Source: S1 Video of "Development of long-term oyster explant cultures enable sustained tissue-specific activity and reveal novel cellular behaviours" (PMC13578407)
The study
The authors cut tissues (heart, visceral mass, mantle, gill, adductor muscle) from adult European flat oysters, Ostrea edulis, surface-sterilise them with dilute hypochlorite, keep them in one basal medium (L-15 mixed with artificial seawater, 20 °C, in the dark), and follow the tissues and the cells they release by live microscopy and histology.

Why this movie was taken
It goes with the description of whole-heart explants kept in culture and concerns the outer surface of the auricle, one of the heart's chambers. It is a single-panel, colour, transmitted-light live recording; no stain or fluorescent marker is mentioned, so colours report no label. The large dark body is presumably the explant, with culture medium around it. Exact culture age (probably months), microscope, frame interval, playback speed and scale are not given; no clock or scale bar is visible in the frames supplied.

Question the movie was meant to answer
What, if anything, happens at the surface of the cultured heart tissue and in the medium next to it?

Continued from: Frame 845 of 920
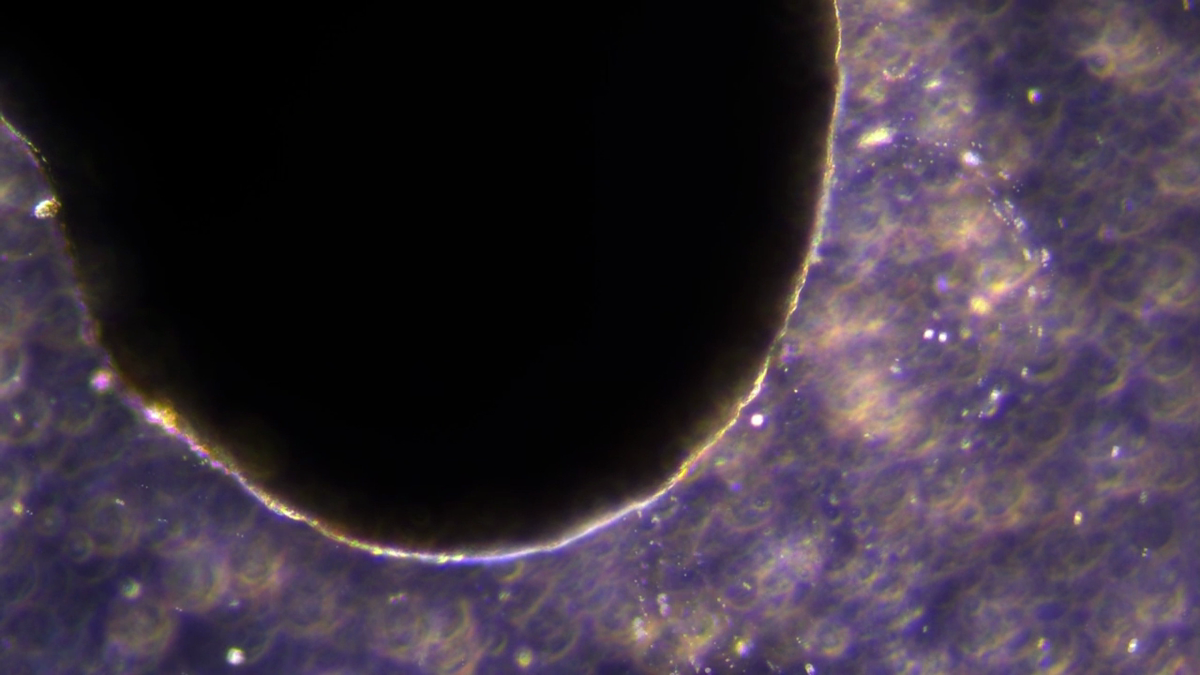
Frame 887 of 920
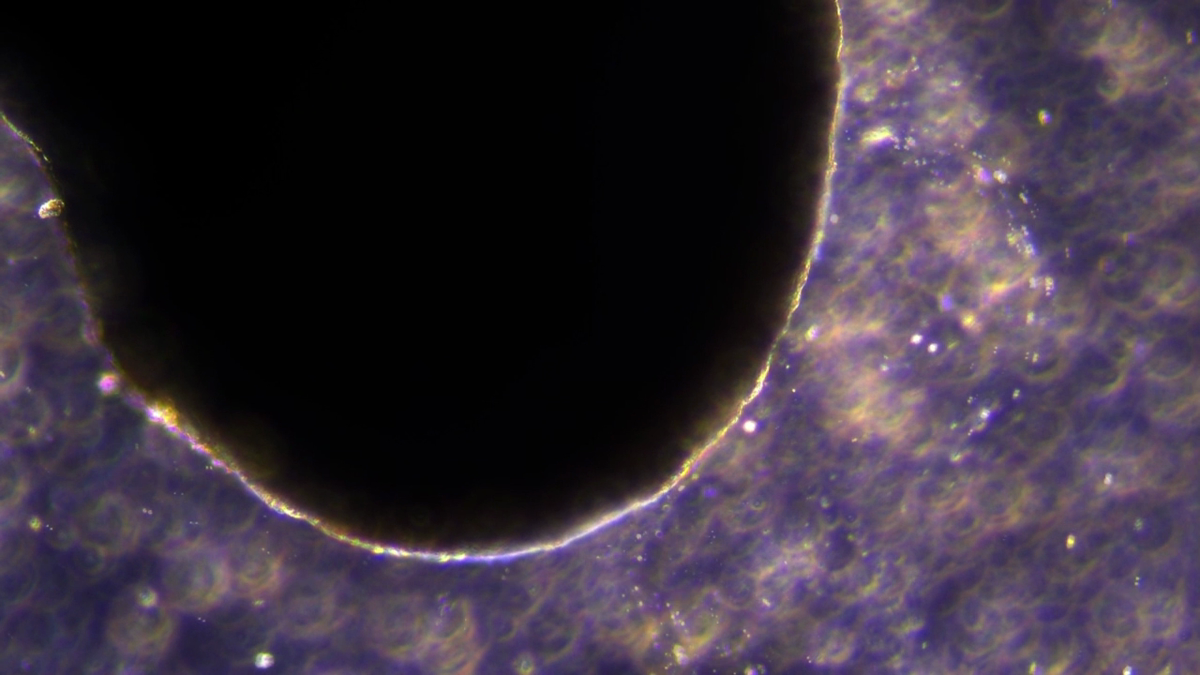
A body clinging to the auricle's flank most likely lifts off into the current here, near the place where an earlier one did. The small spot creeping along the rim stands out from it, is lost for one image, and then a cell-sized body lies just above and outside that place, on the path the current takes. It is perhaps a haemocyte or loosened surface cell, but the gap prevents certain tracing.

Lower down, the blurred body climbing the flank moves up and slightly outward, sharpening as it goes, while its round neighbour keeps edging inward and toward the stream. This supports the divided flow.

On the upper arc, the bright spot resolves again into a sharp body and a blurred one as the sharp one passes ahead, and the inner pair below keeps separating, so neither pair looks firmly adherent. Fine bodies still file past the stationary bright body. The stream's base refills with a loose line of small bodies as larger ones approach from across it. The body in the indentation turns slightly in place, as if tethered in flow. The wall stays uncontracted; ciliated epithelium remains plausible but unseen, and convection possible.

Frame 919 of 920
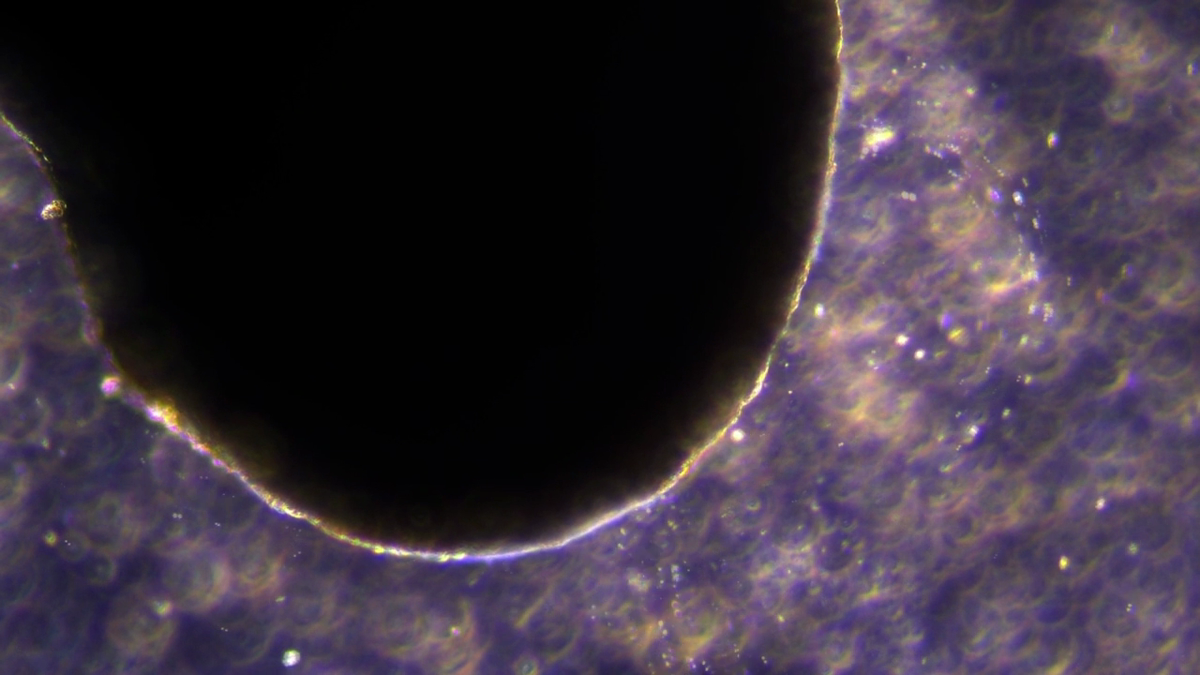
The current carries the body released near the auricle's mid-flank out into the eddy to the end. Beside the rim it travels fast enough to appear as two well-separated images; as it moves outward these close side by side, so it slows about threefold on leaving the wall. Like the earlier mid-flank bodies, it shows fluid fastest close to the surface. It could be a haemocyte, but its tissue of origin is not shown. Lower down, the incoming flow remains divided: one body keeps climbing and moving outward while its round neighbour slides almost against the wall toward the stream. The upper arc's two bodies part further as they move on, and distant bodies pass on with them. Small bodies still supply the outgoing stream, with larger ones approaching from across it.

Over the whole movie, the surface stays smooth, intact and uncontracted while fluid circulates persistently along it, speeding up near it. A living, ciliated epithelium is the explanation I favour, since the routes begin, divide and turn at the wall and bodies accelerate beside it. However, no beating cilia are resolved, and convection remains possible. Higher magnification, or stopping the cilia, could separate these explanations.

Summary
The oyster auricle, kept as an explant, sits in a sustained circulation of medium while its own wall neither contracts nor breaks down (frames 1–919; real times are unknown). Free bodies, perhaps haemocytes or shed cells, are carried passively. A stream leaves the lower margin throughout, fed from the flank gap by frame 135 and from both sides by frame 177. Beside the flank, an eddy turns: bodies move up near the wall, arc outward, pass on along the flank and return (frames 235–315). Two bodies tracked into this loop speed up severalfold as they near the wall and slow as they leave it (frames 385–521), and a second batch follows (frames 549–647). Across the stream, a body approaches the wall, slides along it and leaves again (frames 603–747), so a second eddy is probable. The incoming flow visibly divides at the lower flank by frame 845. Bodies clinging to the rim lift off and join the current (frames 177–217 and 481–519, and probably 859–889). Many pairs and short rows are one body caught twice, so most clumping reports slowing flow, not adhesion. A ciliated surface epithelium driving fluid along the wall would explain these routes, but I infer this driver; I do not see it.

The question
The movie answers the question partly. Around the cultured auricle, the medium clearly moves along persistent, curved, wall-associated routes: the outgoing stream (frames 39–919), the flank eddy (frames 235–315, 521) and the divided inflow (frames 845–919). The surface stays smooth and intact, with no outgrowth. It does release bodies that were clinging to it, though whether these are auricle cells or settled haemocytes is not shown. The tissue shifts slightly and returns four times, but free bodies across the field shift with it, so the whole preparation moved and this is not a heartbeat.

Why the medium moves is not settled. Ciliary beating in a living epithelium is the explanation I favour, because flow divides at the wall, lasts throughout and is fastest close to the surface, where passively stirred fluid should be slowest. In a companion recording of the same study, a dark, rounded body turns steadily in place among still cells, as a ciliated surface could make it do. In cultured Pacific oyster tissue, gill cilia still beat after four weeks and hearts contracted for up to eight (PMC7271890). But no cilia are resolved here, convection is not excluded, and without a time scale or scale bar neither speed nor beat rate can be given in real units. Viability is therefore suggested, not proven.

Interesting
1. Bodies creep along the surface and some are released. On the flank opposite the main eddy, the indentation body moves slowly down the rim, and another below it advances in the second half; both head for the lower margin. On the eddy side, creeping bodies end by lifting off, two of them close to the same place, and one speeds up more than tenfold as it does. They could be loosely attached cells dragged by cilia, or crawling haemocytes. The movement is clear; its cause is uncertain. Inert beads, with and without a ciliary inhibitor, would separate these.

2. Fine bodies repeatedly file outward past a nearly stationary bright body near the upper flank (frames 235, 705, 887). It lies there from frame 1 and is not the pale body that lifted off the rim nearby. It could be releasing particles, or fluid may come into focus there. I am unsure; imaging through depth would show which.

3. The flow runs fastest a few cell diameters from the mid-flank wall, yet bodies heading straight in at the lower flank slow down. That is what a surface with a stagnation point between two oppositely directed currents would give, perhaps neighbouring ciliary fields beating in different directions. My confidence is moderate, since depth is unknown. Mapping cilia orientation along the rim would test it.

